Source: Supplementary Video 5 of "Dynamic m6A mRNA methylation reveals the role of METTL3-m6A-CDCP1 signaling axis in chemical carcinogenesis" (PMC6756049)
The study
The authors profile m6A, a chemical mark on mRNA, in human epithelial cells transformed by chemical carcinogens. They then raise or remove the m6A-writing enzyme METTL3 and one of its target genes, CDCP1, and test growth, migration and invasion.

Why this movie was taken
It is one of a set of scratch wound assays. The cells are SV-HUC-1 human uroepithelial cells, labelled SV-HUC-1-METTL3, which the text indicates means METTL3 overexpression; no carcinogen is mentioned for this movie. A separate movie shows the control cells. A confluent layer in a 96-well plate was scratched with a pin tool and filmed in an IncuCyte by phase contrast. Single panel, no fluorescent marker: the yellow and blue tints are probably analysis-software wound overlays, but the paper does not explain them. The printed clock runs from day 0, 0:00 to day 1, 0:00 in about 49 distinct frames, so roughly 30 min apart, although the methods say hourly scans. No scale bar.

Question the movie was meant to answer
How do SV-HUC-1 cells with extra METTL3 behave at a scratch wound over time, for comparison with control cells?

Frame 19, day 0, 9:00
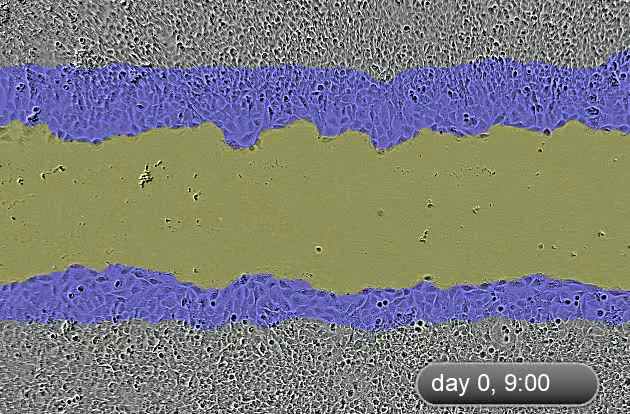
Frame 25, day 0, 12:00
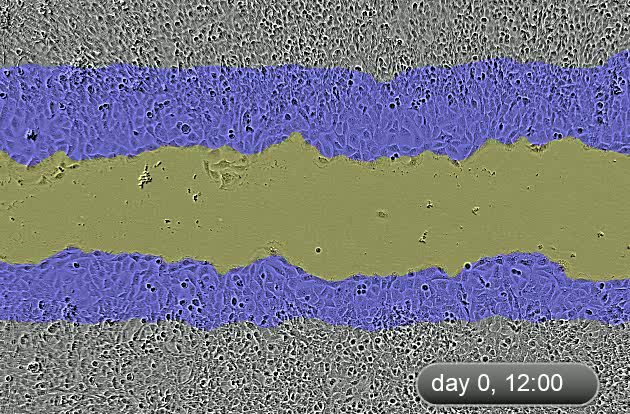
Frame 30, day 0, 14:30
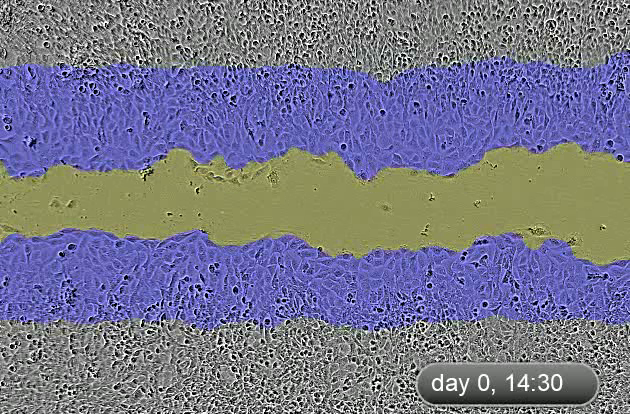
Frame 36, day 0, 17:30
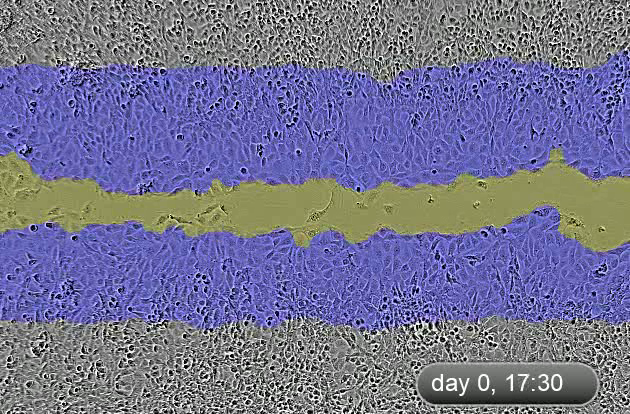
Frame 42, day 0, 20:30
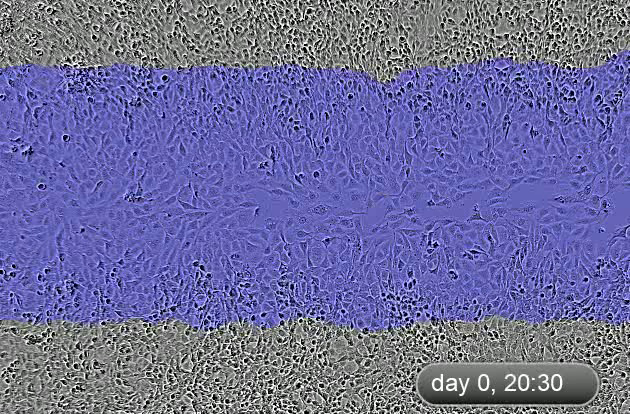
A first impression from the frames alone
A clump riding on the upper sheet nearly stops by about 14:00, hours before the two sheets meet. Seen in frames: the clump starts near the upper margin and moves toward the gap with the sheet at about the pace of the front until roughly 14:00. It then stays at almost the same depth for the remaining 10 h, apart from field jitter. About 30% of the wound was still open when it stalled, and other stretches of the upper front kept advancing, including the one carrying the second debris clump. Inference: the follower rows here may have stopped flowing before contact, so later closure would come from spreading of the outermost cells and from single cells. That would change how the steady pace is read, because migration of the whole band could give way to stretching at the edge. The local front at the left end also looks slow from 14:00 to 17:30, but thin cells scored as bare hide part of it.

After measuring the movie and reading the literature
A debris clump slows in one local stretch
A speck of debris riding on a healing cell sheet slowed sharply from about 14 hours and nearly stopped at about 17 hours, as did the cells around it, but most other places at the same depth behind the edge kept moving, so it marks a local pause of untested cause and not a halt of the whole sheet.

Two tests decided this report. Whether early contact explains the stall: tested over 12 columns and not supported (rho 0.15, p 0.64). Whether the slowing is band-wide: it is not.

The first reader saw a debris clump on the upper sheet nearly stop at 14 h and suggested that cells behind the edge stop before the sheets meet, leaving the edge to stretch. Frames jump by up to 14 px, so positions were corrected with debris fixed to the plate; a second clump still on the plate then holds within 0.6 px.

Corrected, clump 1 moves at 7.4 px/h at 10-14 h, 2.2 at 14-17 h and 0.3 at 17-20.5 h. The fall is smooth, reaching 0.7 px/h at about 17 h. Cells around it, tracked independently, match: 6.9, 2.6, 0.6 px/h. So the clump is a fair marker, and its stretch of sheet really slowed.

It is local. The drop to 0.38 of earlier speed at 14 h is seen in 1 of 13 columns; the other 12 kept 0.67-1.68 and averaged 4.5 px/h. Later, 3 of 13 were under 1.5 px/h at 17-20.5 h (x = 30, 210, 435). Slowing came before local contact in 2 of 12 columns, by 2 and 4 h, and after it in 10. The narrow part of the reader's idea therefore holds in two places. The stretching part does not hold at 14-17 h, when clump and front stayed 34-39 px apart; the distance rose to 45 px at 18 h, so local edge spreading late is possible.

The control, with its gap open, slows too (3.3, 2.5, 2.0, 1.2 px/h), and 1 of 13 columns there fell to 0.61 px/h. This is milder, since it began slow, but it gives no reason to link the pause to METTL3. The three hourly Cd movies could not be measured reliably.

The cause is untested. Sections that had run ahead were slower later (rho -0.64), but this was noticed afterwards, weakens without the clump's column, and has the opposite sign in the control. Cell density was not measured, and the image edge cannot be excluded. Column x = 210 did slow as its gap closed, so contact may matter in places.

The paper plots only wound density for this experiment (Fig. 7b). The nearest paper opened separates motion before and after contact in scratch wounds; slowing and local speed waves in sheets are described already.

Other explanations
1. Early local contact or near-contact stops the followers, 15%. I favoured this until it was tested. Against: bare-gap time does not predict slowing time over 12 columns (rho 0.15, p 0.64) or speed at 17-20.5 h over 13 (rho 0.25, p 0.41), and x = 30 and x = 435 slow before contact. For: thin cells fill the left gap by about 17-17.5 h while scored open, and x = 210 fell from 7.0 to 1.4 px/h as its gap closed. Small debris biases the bare-gap measure at the left.
2. Band-wide follower stop with closure by edge stretching (the reader's wider inference), 5%. Against: 10 of 12 columns slow only after contact and the distance is constant at 14-17 h. For: clump-to-front distance rises after 17 h.
3. General decline alone, 5%. For: followers in the control also slow, 3.3, 2.5, 2.0, 1.2 px/h. Against: the x = 30 drop exceeds all 12 others.
4. Clump slips or sticks, 3%. Against: surrounding cells match. A looser ring of tiles disagrees at 11-14 h (2.4 vs 7.9 px/h) and agrees at 14-17 h.
5. Image edge or an obstacle outside the field, 7%. x = 435 shows slowing away from the edge, but the edge cannot be excluded for x = 30.

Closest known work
Nearest: PMC4109844 (opened), scratch assays in DA3 and MDCK cells split into free propagation, front matching and post-closure, with analysis before contact because contact perturbs local motion. Same: local motion in a closing sheet. Different: no single marker, and here the slowing in x = 30 precedes contact.
PMC5990758 (opened): sheet speed depends on density, proliferating sheets slow with time, and local speed rises and falls in waves. Covers both the general decline and local fluctuation; MDCK strips without an opposing sheet.
PMC3167843 (opened): healing is edge spreading then sheet migration, with speed falling behind the edge; the reverse order to the reader's.
PMC6305394 (opened): methods for single-cell speed in scratch assays; no such stall in the passages read.
Left as new: only this instance, in SV-HUC-1 cells.

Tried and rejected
Early contact as the cause was tested over columns and not supported. The first report's statement that no control column stalls was wrong: one of 13 fell to 0.61 px/h with the gap open. Frame-1 templates lost the debris and were replaced. Hourly Cd movies: no values for one; 1.1-1.6 and 0.4-0.6 px/h with spreads as large in the others, while gaps kept closing, so not used. The ring-of-tiles measure disagreed before 14 h. One follower run crashed and was rerun.

